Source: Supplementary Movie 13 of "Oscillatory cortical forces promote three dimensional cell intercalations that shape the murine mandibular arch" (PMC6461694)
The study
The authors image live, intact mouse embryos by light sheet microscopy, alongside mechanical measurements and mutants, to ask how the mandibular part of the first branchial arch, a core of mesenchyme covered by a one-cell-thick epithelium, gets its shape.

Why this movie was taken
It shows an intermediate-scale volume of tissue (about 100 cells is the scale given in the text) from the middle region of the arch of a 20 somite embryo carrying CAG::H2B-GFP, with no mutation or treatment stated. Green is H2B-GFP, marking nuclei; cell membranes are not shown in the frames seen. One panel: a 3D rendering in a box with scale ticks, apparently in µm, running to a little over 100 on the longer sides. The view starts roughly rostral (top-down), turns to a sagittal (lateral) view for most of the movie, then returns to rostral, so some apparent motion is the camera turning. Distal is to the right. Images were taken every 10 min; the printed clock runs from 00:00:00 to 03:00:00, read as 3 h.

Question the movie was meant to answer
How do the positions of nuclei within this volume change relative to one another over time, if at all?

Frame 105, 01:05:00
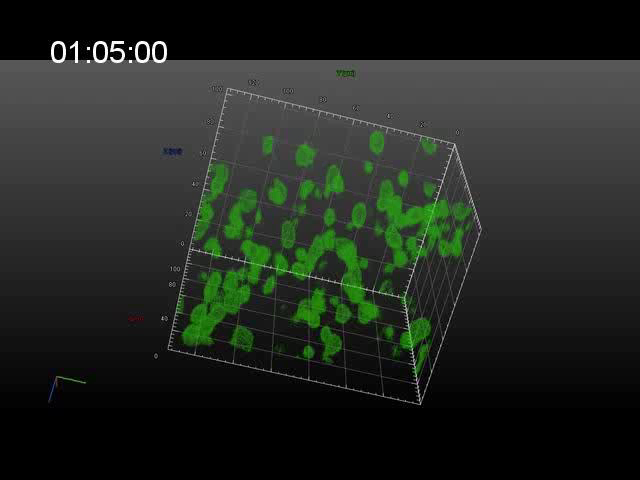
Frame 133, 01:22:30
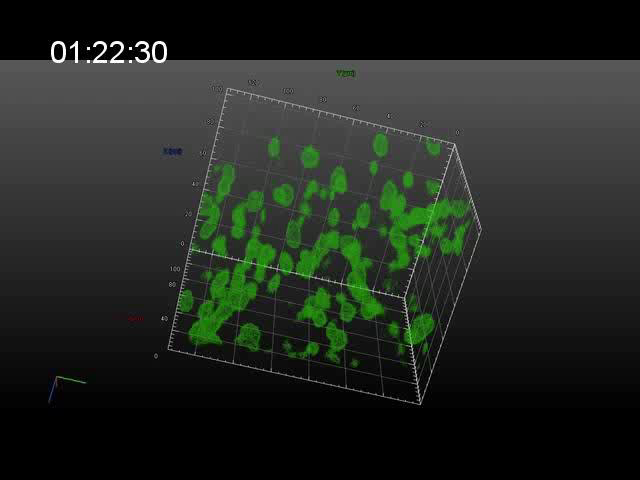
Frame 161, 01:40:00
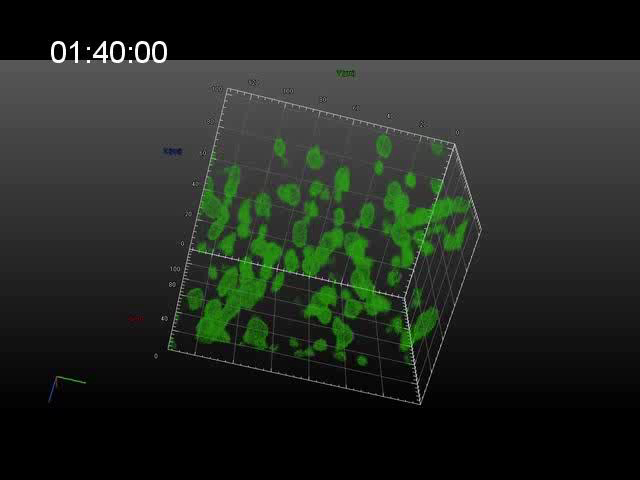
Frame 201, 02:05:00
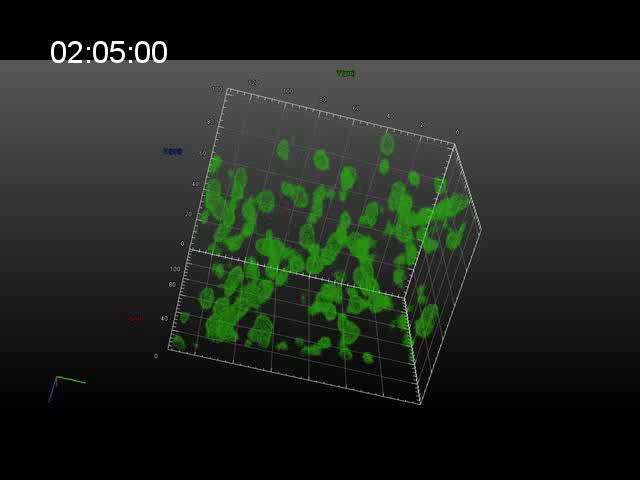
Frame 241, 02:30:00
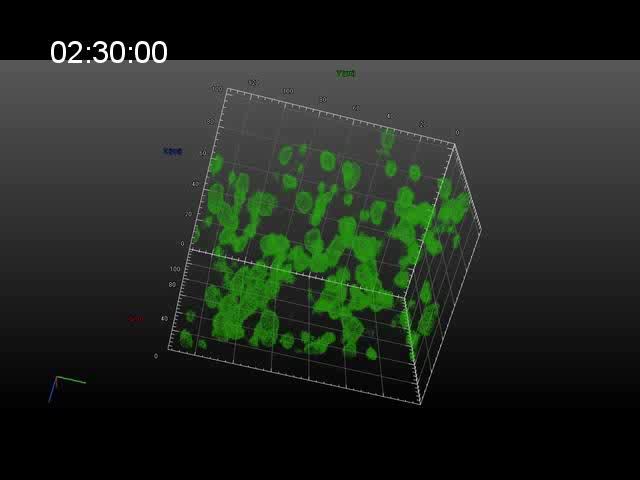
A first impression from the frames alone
A joined pair of unequal nuclei parts in opposite directions and one member closes on a new neighbour. Seen: the camera is steady here. A two-lobed profile keeps its waist for many stacks, thins to a bridge from clock 02:15:00 and shows a clean gap by 02:30:00, when its centres are about 15 µm apart, up from about 10 µm. The members move in opposite directions across the arch, which shared drift cannot produce, and the distal one approaches the rod-shaped profile. Inference: this is the best candidate in the movie for one apparent neighbour being lost and another gained, as in intercalation. Slow parting and unequal sizes argue against anaphase, but late separation of daughters from an unseen division, or overlap in depth, remains possible.

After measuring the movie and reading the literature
Two "parting" nuclei were never actually joined
Two nuclei that seem joined and then pull apart in this mouse jaw-arch movie lie one behind the other, about 55 µm apart in depth whenever depth could be measured, so their parting is a line-of-sight effect and not two neighbouring cells separating.

The first reader saw a two-lobed nuclear profile part into two, with one member closing on a rod-shaped neighbour, and proposed a neighbour exchange. The limit first: depth cannot be measured at frames 33-256, when the camera is fixed, so the overlap itself is judged from the views before and after it.

The screen event is real, for one pair in one movie. A bright proximal nucleus (P) and a paler distal one (D) go from overlapping to clearly apart, reaching about 15 µm in projection with a clean gap by about frame 248. Both drift distally, like an isolated nucleus nearby, while diverging along the other screen axis.

They were not joined in any view that can test it. The camera turns at the start and end, and within one stack the nuclei cannot move, so relative shifts are parallax. At frame 4, P and D are 64 px apart; as the camera turns to the sagittal pose they slide onto one line of sight. When it turns back they swing to 73 px apart by frame 272. Without any depth model this means at least 34 and 39 µm. A camera fitted to the printed box (0.30 px) gives 50-58 µm in 5 of 5 measured stacks, three early and two late. Synthetic pairs 10 or 15 µm apart come back as about 11-12 and 16 µm, so close neighbours would not be read as 55 µm. A small blob lies in P's path during the late turn; viewing every frame and comparing fits (0.31 against 2.57 px) rules out a mix-up.

The waist and thinning bridge are therefore best read as overlap in depth. Fresh daughters would not be 54-58 µm apart straight after parting. Uncertainty per stack is 12-25 µm, and outlines merge at frames 33-121, so early and late identity is inferred; the pair seen parting, however, is the one measured in the late turn. Why the two shift sideways is untested.

The supposed gain is undecided. D and the rod approach by 2-3 µm on screen, the rod forms when two profiles overlap, and their late 3D distance is 11-19 µm with wide error.

The paper reports intercalation here from small groups and one membrane-labelled movie. It does not describe this pair, and the coloured nuclei in Fig. 3c appear to be others. A referee warned that nuclear position alone can mislead. Nothing here bears on the paper's own cases.

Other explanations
1. Loss of a true neighbour contact (about 2%): would need P and D to close about 40 µm in depth and reopen it while the camera was fixed. Immediately after the gap opens (frames 257-264) they are already 58 µm apart (46-71).
2. Late separation of daughters after an unseen division (about 2%): daughters would be near each other after parting; they are 54-58 µm apart at frames 257-272. Two separate nuclei also exist at frames 1-32 on the same line of sight.
3. Different nuclei early and late (about 3%): possible because outlines merge at frames 33-121, but it does not rescue the claim, since the pair that parts is itself measured at 54-58 µm.
4. Gain of a new neighbour by D at the rod: cannot be told. Late 3D distance is roughly 10-30 µm; whether it changed was not measurable, and the rod may be two nuclei overlapping.

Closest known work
PMC6461694 (opened; nearest): 3D mesenchymal intercalation in the same region and apparently the same volume. It does not describe this pair, and this pair is not an example of it.
PMC8570695 (opened, passages): neighbour exchange scored from 3D membrane segmentation in mouse lung epithelium, the kind of evidence missing here; different tissue.
PMC11368818 (search abstract only): projected 3D information can mislead in microbial widefield imaging; same general caution, different optics.
PMC10247533 (search abstract only): rosette-based radial intercalation in mouse axial mesoderm; different process.
Left as new: nothing biological; only that this one apparent event is an overlap in depth.

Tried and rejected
First camera fit was degenerate, 7.6 px rms; refitted with the image centre constrained, 0.30 px. One run failed on a library call and was redone. Swapping P with a small neighbouring blob in the late turn would have shortened the distance; rejected by frame-by-frame viewing and fit error. Two-Gaussian fits are unreliable before about frame 150. Repeated or spliced frames do not explain the event: stacks change every 8 frames, and spikes every 12 frames look like compression keyframes. A literature search for reported projection artefacts of this kind found no direct match.

